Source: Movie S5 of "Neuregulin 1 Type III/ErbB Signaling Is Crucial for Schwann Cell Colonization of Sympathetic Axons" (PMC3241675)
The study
The authors culture superior cervical ganglia from mouse embryos on collagen gel with nerve growth factor (NGF), which makes sympathetic axons grow out of the explant. They use drugs, a mouse mutant and time-lapse imaging to study Schwann cells, the glia associated with these axons, and test what ErbB receptor signalling does in their migration, division and survival.

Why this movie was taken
It is the control (E17 explant, NGF only) for Movie S7 (ErbB inhibitor) and Movie S9 (aphidicolin, which blocks cell division), with drugs added there on day 3 in culture. Single greyscale panel that looks like transmitted light; no fluorescent marker is stated for it. Imaged between days 3 and 4 in culture, one frame every 10 min; 89 frames, so about 15 h if none were dropped. Scale bar 100 µm. A white arrow is drawn in the first frame; its meaning is not stated for this movie, though arrows in the companion Movie S6 mark migration direction. The position of the explant is not labelled.

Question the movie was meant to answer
Without added inhibitors, do Schwann cells move along the axons, and if so how and in which direction?

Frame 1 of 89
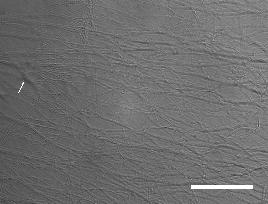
Sympathetic neurons of the superior cervical ganglion have filled this collagen surface with axons by day 3 in culture. NGF, which these neurons normally obtain from their target tissues, binds TrkA and keeps them alive and extending. Their axons have gathered into fascicles that run roughly parallel across the field, splitting and rejoining in a shallow mesh, as expected when axons adhere to one another as well as to the gel. Neither the explant nor a growth front can be identified, so this frame does not tell us which way along the fascicles is outward.

Schwann cells are the other partner. In other peripheral nerves, these glia use axons as their track, and axonal neuregulin-1 acting through ErbB2/ErbB3 supports their migration, division and survival. Here no inhibitor is present, so the movie should give the baseline: whether glia travel, in which direction, and whether they go singly or in chains.

At this moment the axonal scaffold is established, but glia are hard to tell from it. Without a marker, the small thickenings and branch points on some fascicles could be Schwann cell bodies, axon crossings or varicosities. The arrow lies beside a thicker, blurred strand, perhaps axons with glia attached; only movement over the coming hours can separate these possibilities.

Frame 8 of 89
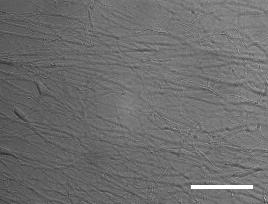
Elongated cells, probably Schwann cells, are now travelling along the axon fascicles. What I called a thicker strand by the arrow is better read as a cell: its body advances about 20 µm over these 70 min. The arrow reappears beside it in frame 7 but does not point along its path, so here it seems to tag the cell.

A second spindle-shaped cell enters from the same side around frame 5 and slides along a fascicle, covering roughly 30 µm in 30 min, and another dark spindle is just appearing at that edge. The tagged cell moves more slowly and has turned steeply across the local axons, with a broader body, perhaps while changing tracks. Speed therefore differs between cells, as expected if each repeatedly extends a process, grips axons and pulls its body forward.

The two cells we can follow move separately, in the same general direction. That is probably outward, but the explant is out of view, and without a marker fibroblasts remain possible.

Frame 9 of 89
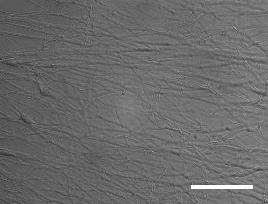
The two probable Schwann cells keep advancing separately and in the same direction, but with different relations to their axons. The spindle-shaped cell on the oblique fascicle shifts its body about 10 µm in this 10 min step, close to its earlier pace of roughly 1 µm per minute. Its long axis stays aligned with the fascicle, as expected if it grips the axons at the front and contracts its rear.

The tagged cell, which had lain steeply across the axons, now has a bend: its rear remains steep while its front end swings into line with the neighbouring fibres, and its body moves only a few micrometres. It is probably reorienting onto a new track, which would explain its slower progress, though one frame cannot show whether it will hold that course.

The dark spindle at the entry edge barely moves. The axon fascicles ahead keep their layout, so the cells are moving over a largely stable scaffold rather than being carried by it.

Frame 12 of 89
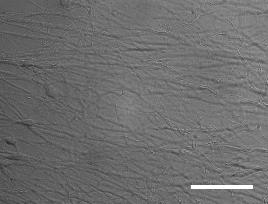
More glia are entering from the same side, and all the probable Schwann cells still move the same way, each in a stop-and-go fashion. The tagged cell gains about 10 µm in 30 min. Its front stays aligned with the oblique fibres while its rear remains angled, which supports the idea that it is switching tracks; the arrow's return beside it confirms it is the followed cell.

The second spindle slips forward only a few micrometres by frame 10, then stalls where fibres diverge, its body swinging closer to one branch. Competing adhesions at such a fork probably make cells pause.

Others keep going. The spindle at the entry edge creeps forward about 10 µm, and a new dark cell arriving below the stalled one covers roughly 15 µm between frames 11 and 12. A thickening on an upper fascicle also slides about 30 µm, probably another glial cell. Neighbours starting and stopping independently argues against gel drift or a cohesive sheet, although the steady inflow could still include loosely following cells.

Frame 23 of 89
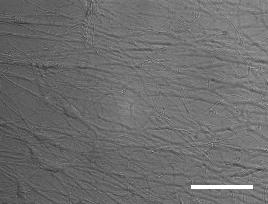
The tagged cell has finished switching tracks and now moves faster. While its body still lay across the axons it gained only about 20 µm in the 70 min up to frame 19; once aligned with the oblique fascicle it covered nearly 30 µm in the next 40 min, and it is now a slim spindle lying along the fibres. This fits contact guidance: traction probably becomes productive once front and rear pull along the same axons.

The other probable Schwann cells differ. The lower spindle follows its fascicle for roughly 65 µm over the interval. The dark cell above it runs about 30 µm, pauses beside the cell stalled at the fork, then by frame 21 stretches steeply toward the lower fascicle. Those two came close but did not clearly travel on as a chain.

Axons around the fork are drawn into new, straighter lines, so the scaffold is less fixed locally than I suggested, perhaps because cells tug on it. All net movement remains in the same direction, with no clear division.

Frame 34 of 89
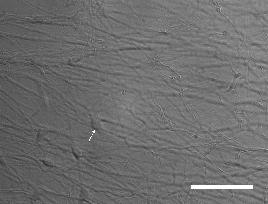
The tagged cell, probably a Schwann cell, has run along its oblique fascicle and slowed sharply at the next junction. It covers about 20 µm in the first 40 min, moves only a few micrometres in the next 30, then creeps about 13 µm by frame 34, where the oblique axons bend into the flatter bundles ahead. There its body becomes compact and by frame 34 stands steeply across the local fibres again, so the fast, aligned phase I described was a temporary run, not a lasting change. This repeats the slowing seen at its first track change and supports the idea that guidance weakens where axons offer competing adhesions. Cell traction and axon tension probably both shape the kink.

Behind it, dark spindle-shaped cells continue to travel the lower fascicles. One advances roughly 20 µm between frames 32 and 34, while a neighbour near it hardly progresses after frame 30. They are close together but out of step, so independent migration still fits better than a chain. Movement that can be followed keeps the same general direction, and no division is clear.

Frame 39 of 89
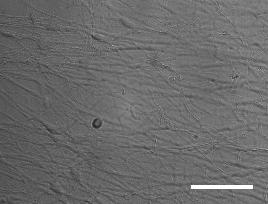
The tagged cell, probably a Schwann cell, has stopped travelling and rounded up on its axons, most likely to enter mitosis. Its steep body broadens over the first 20 min, becomes oval by frame 37, and by frame 38 is a smooth, dark-rimmed sphere about 17 µm across, which stays put in frame 39. Dividing cells typically loosen their adhesions, stiffen their actin cortex and swell slightly, making room for the spindle. The stall I put down to competing adhesions at the junction may instead have been partly preparation for division. Dying cells also round up, but the smooth outline without blebs or fragments favours mitosis; two daughters would settle it.

The surrounding axons stay in place and other probable glia keep going, so this is one cell's decision rather than a culture-wide reaction. A spindle on an upper fascicle pauses, then gains roughly 30 µm by frame 39 in the usual direction.

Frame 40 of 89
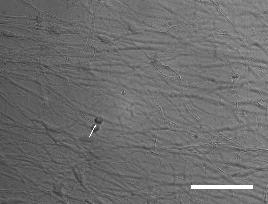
The tagged cell, probably a Schwann cell, has divided: the single sphere of frame 39 is now two compact dark bodies lying against each other, about 13 µm between centres, with the arrow returning at the gap between them. This supports mitosis over death as the reason for rounding. The cell was spherical for only two frames, so anaphase and at least most of furrowing fell within about 10 min, as expected once the spindle checkpoint releases the chromatids and an actomyosin ring contracts. A thin bridge could still join the daughters.

They separate steeply across the local axons. The mother also lay steeply before rounding, but the two axes differ by roughly 40°, so she preserved her orientation only loosely. In other cells, the way the edge retracts during rounding correlates with the spindle axis, through cues at retraction fibres (PMC4910015); that may apply here, but this division is weak evidence for it.

Neither daughter has respread or resumed travel. Meanwhile a spindle-shaped cell on the upper fascicle advances roughly 10 µm in the usual direction, so migration and division coexist in this culture without inhibitor.

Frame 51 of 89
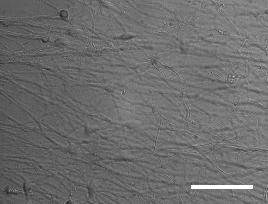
Both daughters of the tagged cell, probably Schwann cells, respread, but they draw apart in opposite directions before either travels. Around frames 42–43 they have flattened and their outlines are hard to separate. By frame 45 the leading sister is an elongated, dark cell with a process along the axons ahead, its body less than 10 µm from where it began. The other is a fainter body that has slipped about 15 µm back toward the entry side, leaving the pair roughly 35 µm apart. Over the next 40 min the leader flattens and advances roughly 30 µm in the mother's direction, the arrow returning beside it in frame 49, while the trailing sister stays almost still and only starts to edge forward by frame 51. Renewed adhesion and polarity thus precede translocation, so division interrupts the leader's journey for about an hour rather than ending it, and sisters born on the same axons restart at different times.

By frame 51 another cell, among the upper axons, is a smooth, dark-rimmed sphere about 15 µm wide, and one at the lower edge rounded around frame 47. These are probably further mitoses, though no daughters are confirmed. Other dark spindles keep travelling between them.

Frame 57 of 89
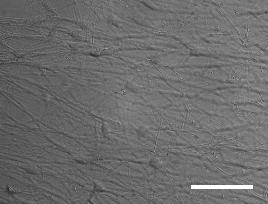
The probable Schwann cells keep travelling along the axons, but one now turns back, so outward travel is a bias rather than a rule. The spindle on the upper axons bends where an oblique fascicle meets its track, stands steeply along it by frame 54, and by frame 57 lies about 30 µm away, partly back toward where it came from. The junction probably lets a side process win the pull and become the new front.

The upper rounded cell divides: its sphere lengthens along the axons in frame 52 and is two compact bodies about 14 µm apart in frame 53. By frame 55 the sisters are slim forms roughly 30 µm apart, one on each side of the birthplace, so they too respread within about 20 min and part in opposite directions.

The lower spindle holds its direction, gaining only about 12 µm up to frame 54, then nearly 40 µm in 30 min, before compacting where axons diverge. The tagged daughter has become broad and faint, advancing only about 15 µm. The steep cell behind it, probably its sister, moves forward about 27 µm without aligning to the fibres, so alignment is not essential for progress.

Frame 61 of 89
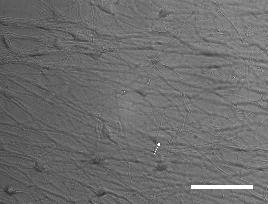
The tagged daughter, probably a Schwann cell, has sped up again after its slow, flattened phase. Its body advances roughly 10 µm in the first 20 min and about 15 µm in the next 20, becoming smaller and darker as it goes. It probably regains traction as it pulls its spread body together, though its tone varies too much to trace its outline at every step.

The steep cell behind it shows protrusion and translocation separately: it extends a curved process about 15–20 µm forward by frame 59, while its body shifts only a few micrometres and then broadens. The tip gains no more ground, so it has reached forward but not yet pulled its body after it.

The lower spindle gains about 10 µm, then stalls, while another follows on the same fascicle by about 25 µm, still well separated. The cell that turned back keeps going: stretched along the oblique fibres, it lies about 25 µm farther back by frame 61, roughly 50 µm in all over some 80 min. Its reversal is therefore a sustained run, not a brief swing at the junction. No new division is clear.

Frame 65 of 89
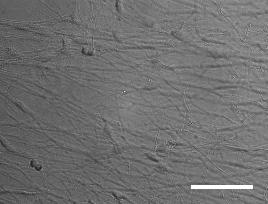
Probable Schwann cells enter a burst of division: three separate cells round up and split within 40 min, so proliferation accompanies migration in this inhibitor-free culture. The compact cell near the arrow, probably the stalled lower spindle, is a sphere about 16 µm wide at frame 62, elongates steeply in frame 63 as expected in anaphase, and is two touching bodies by frame 64. One apparent daughter is already spindle-shaped in frame 65; the other is fainter. A tagged daughter born less than 4 h earlier would be unlikely to divide again so soon.

Cells among the upper axons and near the entry edge are spherical in frame 64 and two-lobed in frame 65. The upper pair lies along the axons, so axon direction does not impose one division angle. Axonal mitogens such as neuregulin may drive this, but the near-synchrony could be chance.

The follower meanwhile advances about 30 µm by frame 64, reaching the steep cell's tip, where their outlines merge.

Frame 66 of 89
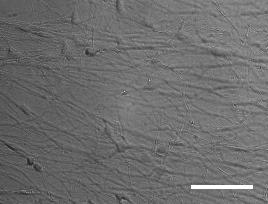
The newly divided probable Schwann cells are leaving mitosis at different rates. Near the entry edge, the sisters move from about 11 to 16 µm apart between centres and lose their rounded outlines, which strengthens the case for completed division. They are probably re-adhering and pulling apart, though a thin bridge could remain. Among the upper axons, only one compact body stays distinct, with a fainter extension along the fibres ahead; its sister has probably begun to flatten there. Near the arrow's earlier position, the dark spindle-shaped daughter is replaced by broad, faint forms, consistent with rapid spreading, but I cannot match each sister.

The steep cell, whose outline had merged with the follower's, now bends sharply where it meets flatter fibres, and a process runs about 20 µm forward along them. One of the two is probably taking up this new track. Two spindles behind the entry-edge pair each advance roughly 12 µm in the usual direction, so division does not halt their neighbours.

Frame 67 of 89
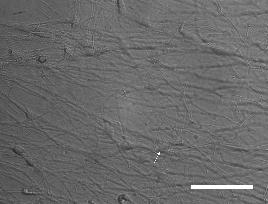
Probable Schwann cells are still entering division as the earlier sisters spread. Two more cells round up: one among the upper axons, about 12 µm across where no sphere was clear 10 min ago, and one at the lower edge, whose irregular body is now a dark-rimmed ring about 15 µm wide. Both are probably loosening their adhesions for mitosis, but no daughters are visible yet.

The compact upper daughter has become a slim form lying along the axons, so it has probably re-adhered and regained polarity within about 30 min of cleavage, faster than the tagged cell's daughter. Near the entry edge, the rear sister stays put while the front one loses its compact outline, probably flattening. The spindle behind advances roughly 14 µm and closes up on the rear sister, a contact that looks like catching up rather than chain migration.

The steep cell's body is fainter, while the flatter process remains; the whole image sharpens here, so I would not call this completed turning.

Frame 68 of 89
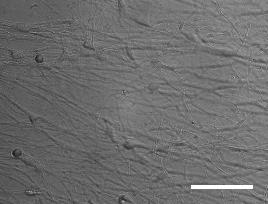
Another probable Schwann cell rounds up, so entry into mitosis continues while neighbours migrate. Near the entry edge, the elongated body at the rear becomes a smooth sphere about 15 µm across within 10 min, beside a fading, elongated neighbour. It is probably the spindle that had just closed up on the rear sister, since a sister born about 30 min earlier should not divide again. The upper cell stays spherical and the lower-edge cell remains rounded, consistent with mitosis before cleavage, but neither shows daughters.

The steep cell's bend now holds a compact dark body, with a process running forward along the flatter axons. One of the two merged cells has therefore probably pulled its body onto the new track behind that process, strengthening the case for a turn.

Farther ahead, a thickening slides about 12 µm along an upper fascicle while nearby branch points stay put, so a probable glial cell is moving over stable axons. The slim upper daughter can no longer be matched securely.

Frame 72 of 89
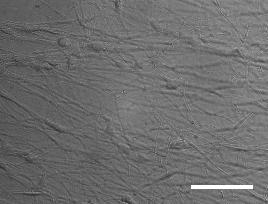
Probable Schwann cells complete three divisions in this 40 min, so the mitotic burst continues. The upper and entry-edge spheres are both pairs by frame 69, confirming those mitoses. The compact body at the steep cell's bend becomes a sphere about 15 µm across in frame 69 and two touching bodies in frame 70. What I read as a body pulled onto its new track was therefore at least partly rounding for division.

The sisters recover at different rates: the entry-edge pair is already elongated and about 20 µm apart by frame 70, whereas the bend pair stays compact until frame 71, then flattens by frame 72. Local adhesion to axons probably sets this pace. Another pale sphere has appeared among the upper axons, perhaps the next mitosis, while the lower-edge cell shows no daughters.

Migration continues alongside. A spindle on the oblique fascicle gains about 30 µm in 20 min, then nearly stalls, and a mid-field cell narrows and advances roughly 30 µm, both in the usual direction.

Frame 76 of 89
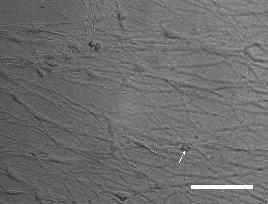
The probable Schwann cells keep dividing and migrating side by side. Among the upper axons, a pale oval body darkens into a sphere about 14 µm across in frames 74–75, and by frame 76 is two touching bodies about 9 µm apart. This is another completed nuclear division, though a bridge could remain. The neighbouring pale sphere loses its round form without clear daughters. The lower-edge cell still has not split and now tapers to one side, so my reading of mitosis there is weaker.

At the bend, a cell, probably one of the recent sisters, narrows into a spindle along the oblique axons and advances about 12 µm after frame 74. The arrowed cell ahead gains about 10 µm while becoming compact. It may be contracting its rear or beginning to round, and its lineage is uncertain.

A cell at the upper edge slides about 25 µm steeply across the main axon direction. It is probably the one that turned back earlier, since a dark body has lain at that edge ever since; if so, it is now returning toward the axons it left, and its reversal was a long detour rather than an escape.

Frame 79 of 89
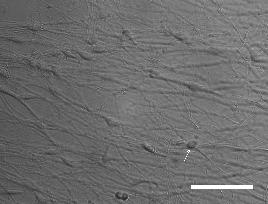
The lower-edge cell, probably a Schwann cell, divides after all: its tapered body gathers into a smooth sphere about 15 µm across by frame 78 and is two touching bodies about 10 µm apart in frame 79. I was wrong to weaken the mitosis reading at frame 76; its long, irregular rounding was probably incomplete detachment before M phase, with cleavage again following within about 10 min of the sphere.

The arrowed cell, in contrast, re-elongates in frames 77–78 and advances roughly 10 µm before compacting again, so its first compaction was not commitment to division. Whether it now rounds for mitosis remains open.

The cell that was crossing the axons steeply shortens, then sends a process about 25 µm obliquely forward by frame 79, probably turning onto the dominant track. A central cell gains about 20 µm along its fascicle, so outward-biased migration continues beside division. The upper sisters lose their compact outlines and draw apart to about 20 µm by frame 79: one stays near the birthplace while the other settles along a neighbouring fascicle, so they have respread onto separate axons.

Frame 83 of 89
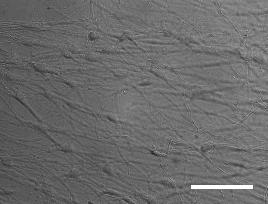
The arrowed cell, probably a Schwann cell, re-elongates and moves on without dividing, so its compaction was part of its locomotion cycle. It stretches along its fascicle in frame 80, thins against the oblique fibres in frames 81–82, and a pale oval body lies about 25 µm farther along by frame 83. That body is probably the same cell, although it was too faint to outline continuously. Compacting alone therefore does not predict mitosis here.

The lower-edge sisters lose their spherical outlines by frame 80 and are slim forms along the axons by frame 83. They re-adhere within about 10–40 min of cleavage, faster than the first tagged daughters. A neighbour above them advances roughly 30 µm outward over three frames, while the dark cell behind the arrowed one creeps only about 12 µm.

Among the upper axons, the sister that stayed near its birthplace gathers into a compact form about 13 µm across by frame 83, while the other slides outward along its fascicle. Only about 70 min after its own cleavage, a second mitosis is very unlikely, so the gathering is probably respreading or a pause in locomotion, another case where compaction misleads.

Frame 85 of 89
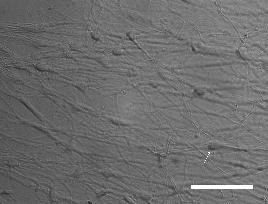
The arrowed cell, probably a Schwann cell, keeps moving outward without dividing. Its body darkens, narrows and advances about 8 µm in 20 min behind a process lying along the axons ahead. The arrow's return beside it supports my identification of the pale oval at frame 83. The process probably anchors its front while contraction gathers and pulls the body, so compaction again looks like part of locomotion.

The dark cell behind it fades into a branched form at the kink in its axons, probably spreading against several of them. Two mid-field spindles on separate fascicles each gain roughly 10 µm in the usual direction, so independent outward migration continues.

Among the upper axons, the sister that had gathered flattens in frame 84 and becomes comma-shaped, without dividing. Its sibling reappears as a dark crescent about 20 µm farther outward, so one newborn lingers while the other migrates. Their neighbour straightens from a bend into an oblique spindle about 50 µm long, probably aligning with a crossing fascicle. A pale oval farther outward lies where two fascicles part, beside a larger pale gap of the same kind, so it is probably a space between axons rather than a rounding cell.

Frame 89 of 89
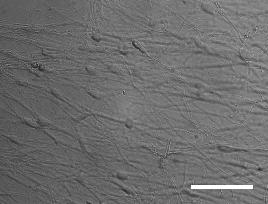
The probable Schwann cells are still both dividing and migrating as the recording ends. Among the outer axons, a compact cell becomes a sphere about 16 µm wide in frame 86, elongates steeply across the axons in frame 87 and is two bodies about 16 µm apart by frame 88. A thin dark strand joins them there, probably the last cytoplasmic bridge. Both turn faint by frame 89, probably because they are spreading. Nearer the entry edge, an elongated cell rounds up in frames 87–88, then becomes an irregular two-lobed form; cleavage is likely, but its rough outline leaves cell damage possible.

The pale oval where the outer fascicles part stays open and in place, as a gap between axons would.

The arrowed cell glides roughly 20 µm outward, stretched along its fascicle, while a small spindle covers about 25 µm. The long oblique cell draws in its rear and advances about 17 µm.

Across this control, probable glia move individually along axons, stop-and-go, with an outward bias inferred from their shared direction, and division only interrupts travel. Whether ErbB signalling drives either behaviour needs the inhibitor movie.

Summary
NGF-supported sympathetic axons form a fasciculated scaffold, and elongated cells, probably Schwann cells, use it as a track. From the first hour they enter from one side and travel in a shared direction, apparently by extending a process, gripping and pulling the body forward. The arrowed cell moves about 130 µm in 5.5 h, fastest when aligned with a fascicle and slowest at junctions. It rounds at about 6.2 h and divides by 6.5 h. One daughter is migrating forward again within about an hour; the other first slips about 15 µm back, then follows later. The arrowed cells keep advancing to the end, although lineage becomes uncertain. Divisions are rare at first (6.5 and 8.7 h), then about eight complete between 10.5 and 13 h, with another at about 14.5 h. Cleavage typically follows within one or two frames of full rounding, and sisters flatten in 10–40 min. Neighbours keep migrating throughout, while some fascicles straighten or shift, perhaps pulled by the cells.

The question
Partly answered. Without inhibitors, cells do move along the axons: individually, stop-and-go, at up to about 1 µm/min in runs but roughly 20–25 µm/h net for the arrowed cell or lineage. Frames 1–12 show entry and independent movement, 19–34 an aligned run and slowing, 38–51 division and resumed travel, and 83–89 continued advance. Nearly all share one direction, but it is a bias: one cell runs about 50 µm back (53–61), and probably the same cell returns across the axons later (73–77). Calling the shared direction outward is inference because the explant is not visible; it fits the same kind of explant assay, in which Schwann cells migrate along the axons from the ganglion to the periphery (PMC3445819). Schwann cell identity is unmarked. ErbB dependence needs the inhibitor movie.

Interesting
Axon junctions may act as decision points. Cells slowed, stalled or turned where fascicles diverged (frames 10, 27–34, 54–57), perhaps because adhesions compete. Moderately sure, from few cells; test by tracking cells on patterned straight and branched axon tracks.

Divisions cluster late. About eight of eleven clear divisions fall between frames 64 and 79. This could reflect axonal mitogen exposure, a partly synchronised cell cycle, or simply more cells in view. The clustering is fairly sure, its cause is not; test with FUCCI reporters across replicate explants, normalising to cell number.

The mother's shape may bias the division axis, but does not fix it. In six of ten divisions where both could be measured, the sisters separated within about 25° of the mother's long axis (for example frames 63–65, 67–69 and 77–79); in the other four, including the arrowed cell, the axis turned by about 40–75° (frames 36–40, 61–64, 68–70 and 85–88). Retraction fibres might carry the memory, as in other cells, where edge retraction during rounding correlates with the spindle axis (PMC4910015). Low confidence; test by comparing pre-mitotic axis with spindle angle in cells labelled for membrane and tubulin, and by cutting retraction fibres with a laser.

